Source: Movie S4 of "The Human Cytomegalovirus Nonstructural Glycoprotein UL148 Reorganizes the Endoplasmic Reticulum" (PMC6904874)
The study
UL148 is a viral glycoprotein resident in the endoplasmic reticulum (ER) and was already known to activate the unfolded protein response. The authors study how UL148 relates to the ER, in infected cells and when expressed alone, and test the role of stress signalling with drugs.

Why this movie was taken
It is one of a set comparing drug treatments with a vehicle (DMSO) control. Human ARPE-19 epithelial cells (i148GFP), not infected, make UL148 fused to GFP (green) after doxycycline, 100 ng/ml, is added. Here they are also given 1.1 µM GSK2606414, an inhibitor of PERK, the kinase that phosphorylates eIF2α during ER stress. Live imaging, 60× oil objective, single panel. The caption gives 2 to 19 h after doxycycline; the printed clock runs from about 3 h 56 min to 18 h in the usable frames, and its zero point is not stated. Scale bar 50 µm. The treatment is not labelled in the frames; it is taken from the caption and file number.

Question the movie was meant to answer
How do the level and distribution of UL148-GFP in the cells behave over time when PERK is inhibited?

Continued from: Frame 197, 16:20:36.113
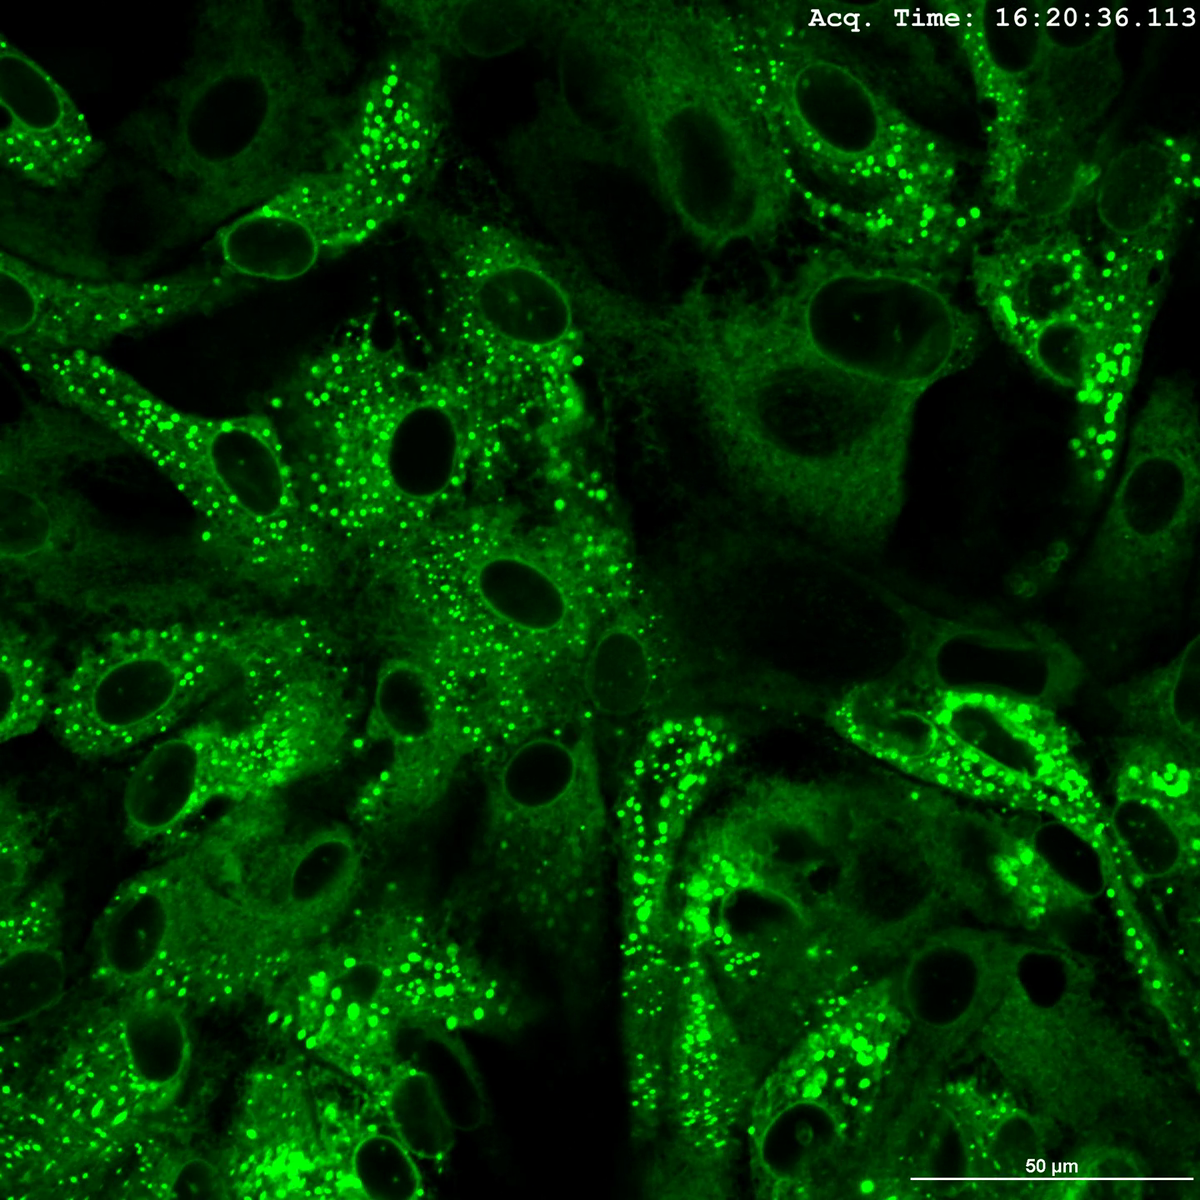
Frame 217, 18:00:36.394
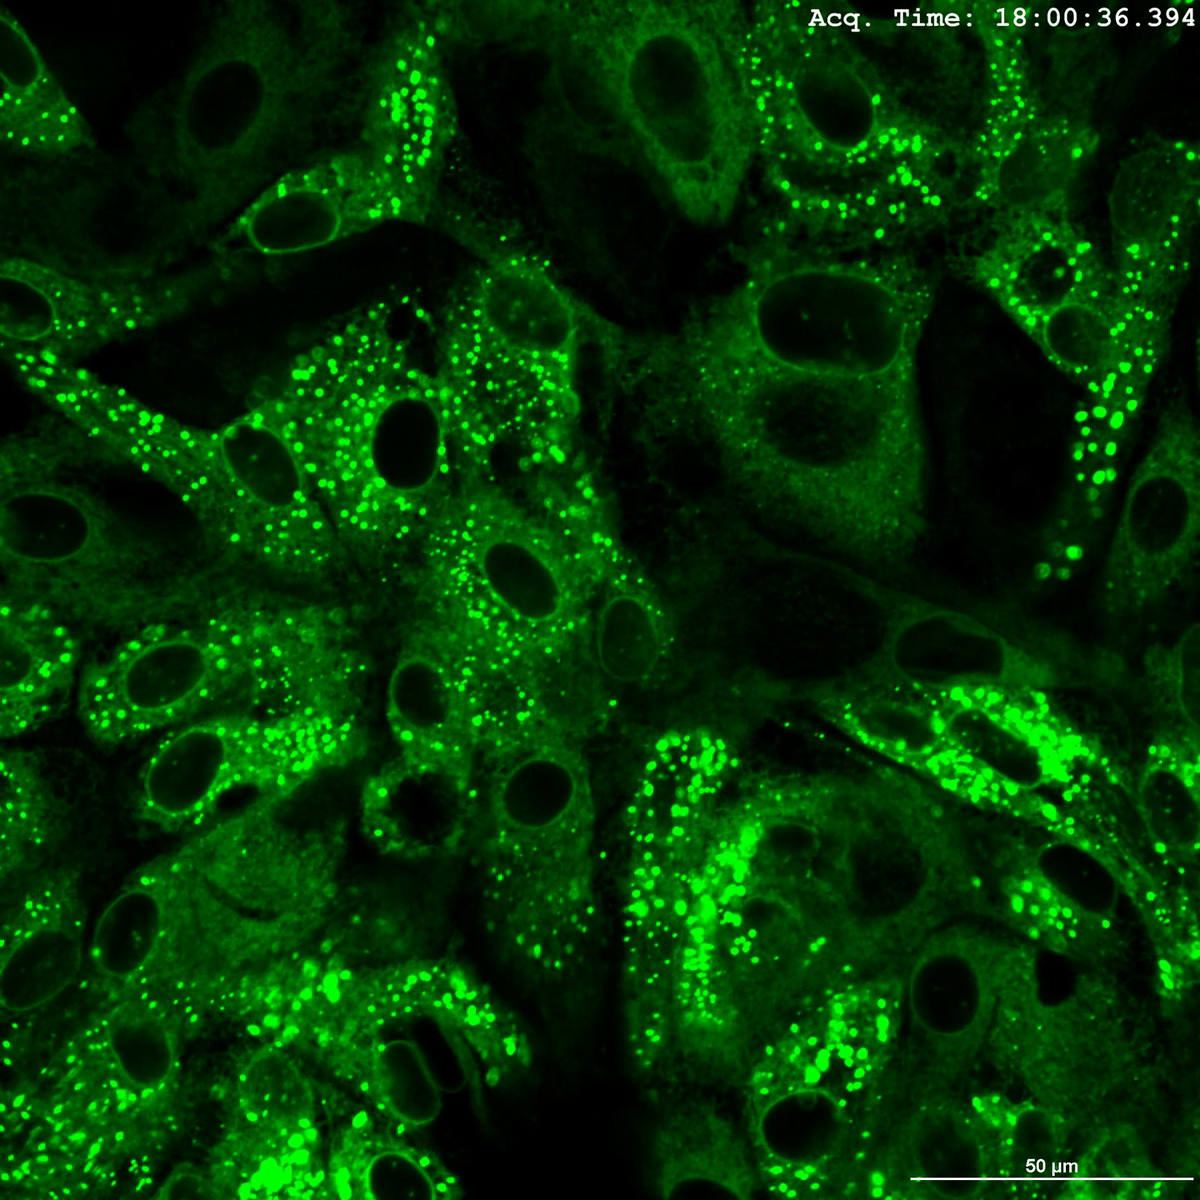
UL148 deposits keep growing and crowding, while the ER between them still glows and the overall level rises only slowly. In the upper late-responding central cell, puncta become rounder and brighter, mostly about 1 to 1.5 µm with the largest near 2 µm, and the lower cell follows with smaller ones. In the narrow-nucleus cell, droplets pack into a nearly continuous mass along one side of the nucleus, mostly after 17:25; they may be fusing, or only stacked beyond optical resolution.

The large-nucleus cell, the long holdout, now has sparse fine dots spread through its ER, clear from about 16:45 to 17:10, so it begins to cluster UL148 many hours after the earliest cells.

The rings in the dim area sharpen into solid droplets in line with the cluster's droplet-filled process, as expected of deposits coming into focus.

Left of centre, a cell rounds up with puncta around a ragged dark interior: its nuclear region breaks up at about 17:45 and clears by 18:00. That sequence resembles the upper-left cell as it entered division, so mitosis is more likely than injury, though the movie ends before a split.

In the DMSO movie at this time, deposits more often form irregular masses beside the nucleus. Clustering thus continues under PERK inhibitor, but its deposits look more dispersed and discrete.

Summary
Doxycycline drives these uninfected cells to make UL148-GFP, which enters the ER. At 3:55 it marks a faint, even network and the nuclear envelope. The signal rises steadily as synthesis, helped by GFP maturation, outpaces loss, then climbs at about half that rate from 15:00. By 7:15–7:35 fine dots appear in a few cells, and by 9:25 puncta are evident in several. From about 9:40 onward many more cells form them, usually across the cytoplasm at once, as expected if UL148 assembles locally within the ER.

Deposits then coarsen. In the multinucleate-looking cluster, droplets reach roughly 2 µm around 11:15–11:50. The central cells stay nearly smooth to 12:25, show widespread dots by 13:45 and carry round puncta, mostly 1–1.5 µm, by 18:00. The large-nucleus cell has only sparse dots by then. ER and nuclear-rim signal persists beside deposits, so UL148 occupies both a network pool and a growing clustered pool. One cell divides between about 8:45 and 9:35, and both daughters inherit deposits. Hollow-looking bodies later resolve into solid droplets, so they were out-of-focus deposits.

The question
With PERK inhibitor reportedly present, UL148-GFP accumulates throughout and moves from an even ER pattern (3:55) into puncta in some cells (9:25), then many (12:25, 13:45), and finally larger, crowded droplets (18:00). Bright late deposits saturate, so levels are relative.

The study's other movies put this in context. In the DMSO movie, a few cells have puncta by about 5:15, irregular masses several micrometres across appear by 9:30, and the mean signal nearly levels off after about 10 h. With PERK inhibitor, puncta appear about two hours later, stay more separate and round, and the signal keeps climbing for longer. ISRIB, which makes cells resistant to the effects of eIF2α phosphorylation on translation (PMC4341466), also shows late, small puncta and a rise that continues to the end. Together they suggest that PERK–eIF2α signalling limits UL148 level and promotes its gathering into large masses, but is not strictly required for clustering. This stays tentative: each condition is one field with its own expression levels and display scaling, with no readout of eIF2α phosphorylation or ATF4 and no treatment label in the frames. In other living cells 250 nM to 1 µM GSK2606414 fully blocked PERK, but the drug also hits KIT and RIPK1 (PMC6443726).

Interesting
1. Cells begin clustering hours apart, and brightness alone does not predict when: well-loaded central cells stayed smooth while neighbours had puncta. The sequence of the ER cargo matters too: i159GFP cells, probably making Rh159, the ER-resident rhesus homologue of UL148 (PMC5006984), load the ER heavily yet stay reticular. So clustering looks specific to UL148 rather than to GFP or ER load. The asynchrony is clear; a cell-specific threshold set by stress state or chaperones is a guess. Track single cells with a UL148 level measurement and an ATF4 or XBP1-splicing reporter.

2. Nuclear envelopes mostly stay smooth while peripheral ER fills with puncta. The short bright streaks or dots inside some nuclei are a separate matter: in the large nucleus they hold their place from 9:25 to 18:00, and similar ones occur in i159GFP cells, so they are probably envelope invaginations rather than UL148 clusters. Z-stacks with lamin and ER-membrane markers would test this.

3. Deposits become round yet often stay separate for hours and survive cell division, suggesting membrane confinement or slow internal mobility. The shape and survival are clear; the mechanism is uncertain. Photobleaching, faster imaging of contacts, and correlative electron microscopy with ER and lysosome markers would distinguish these.

